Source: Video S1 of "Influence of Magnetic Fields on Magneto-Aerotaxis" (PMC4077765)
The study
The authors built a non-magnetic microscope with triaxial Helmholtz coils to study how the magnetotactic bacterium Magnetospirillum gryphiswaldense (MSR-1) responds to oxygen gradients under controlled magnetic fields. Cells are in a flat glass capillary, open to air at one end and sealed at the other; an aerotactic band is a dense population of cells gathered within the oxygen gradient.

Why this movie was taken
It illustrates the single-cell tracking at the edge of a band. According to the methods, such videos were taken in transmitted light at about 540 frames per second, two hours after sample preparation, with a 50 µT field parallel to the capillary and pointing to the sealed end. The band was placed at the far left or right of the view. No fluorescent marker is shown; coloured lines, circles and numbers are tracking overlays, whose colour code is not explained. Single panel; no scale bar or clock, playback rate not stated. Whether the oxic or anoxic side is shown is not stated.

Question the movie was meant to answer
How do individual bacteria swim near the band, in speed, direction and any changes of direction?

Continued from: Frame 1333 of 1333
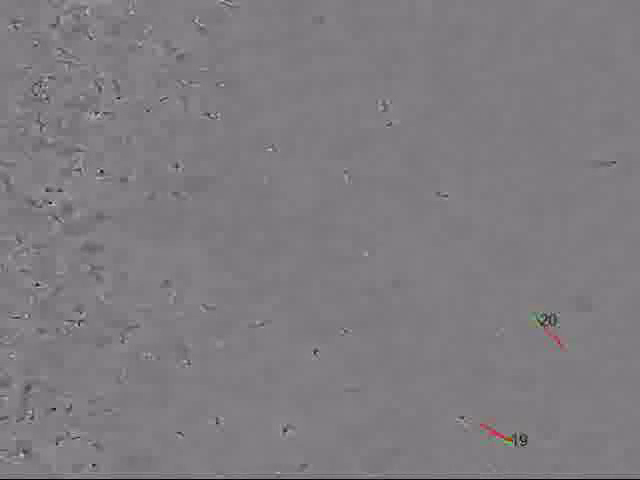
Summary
*Magnetospirillum gryphiswaldense* gathers where respiration and inward diffusion set a low oxygen level. In other work, magnetosome chains turn the cells along the field, flagella at both poles drive them, and oxygen signalling biases reversals. This movie shows only the resulting movement. If movie frames match the 540-per-second camera frames, it lasts about 2.5 s.

The band is present from frame 1 and still there at 1333, its density drop in the same place, though its edge looks somewhat looser late on. Outside it, cell 9 creeps bandward until its track ends near frame 622 (1.15 s). Cell 14 runs obliquely outward for several body lengths between frames 505 and 877 (0.9–1.6 s). Cell 12 first rocks, then advances bandward from about 745 to 1250 (1.4–2.3 s). Cell 16, continued as 20, moves bandward while 17 and 19 move outward. The longest bandward run belongs to an untracked cell, more than four body lengths from 877 to about 1255, after which it stalls short of the band. In frame 1 about three quarters of the resolved elongated bodies lie within 30° of the presumed field axis, so alignment is real but loose. That suits 50 µT: values measured elsewhere (PMC5472611) imply about 3 s to turn a passive cell, longer than the movie. No tracked cell is seen entering the band.

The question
The movie answers this partly. Direction is clearest: cells swim both toward and away from the band, often obliquely (frames 793, 961, 1153, 1237). Mean speeds of labelled cells run from under one body length per second (13) through about one (9, 12) and four (16) to six (14); some untracked cells reach about six to ten. If bodies average the 3.7 µm reported elsewhere (PMC5472611), the faster cells swim at some 20–35 µm/s, but without a scale bar or confirmed playback rate this is only an estimate. Direction changes are few and short. Cell 12 backs up by frame 229. Cell 13 creeps outward by about a body length, turns back near 720, is home by 865, pauses, and edges outward again to about 1210. Neither makes an apparent U-turn, which fits motor switching but also rocking on an attachment. No reversal can be tied to oxygen, and the oxic or anoxic side is unknown.

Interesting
First, nearly all labelled tracks tilt the same way: bandward cells (9, 12, 16, 20) and outward cells (13, 14, 15, 17, 19) travel in opposite senses along slanted lines, while 18 moves crosswise. This could mean two-way swimming along a field axis tilted from the presumed one, but the slopes range from about 15° to 60°, so one axis alone does not explain them; crosswise drift may add to it. The shared tilt is clear, its cause uncertain. Rotating the field, zeroing it, and adding non-motile cells or beads would separate magnetic steering from flow.

Second, several untracked cells repeatedly shrink and reopen almost in place: one between 13 and 19 (from about frame 601), one between 14 and 19 (793–1200), one beyond 15, and one beside 19 near the end. Turns within about 0.1 s are too fast for the field, so flagella probably drive them. The first also slips bandward by more than a body length, which argues against attachment to the glass. Non-motile mutants and three-dimensional imaging would test this.

Third, neighbouring cells differ greatly in pace, which could reflect unequal motor output or energy supply. Confidence is low, since depth and attachment also matter. Longer tracks with local oxygen measurement and a membrane-potential dye would help.

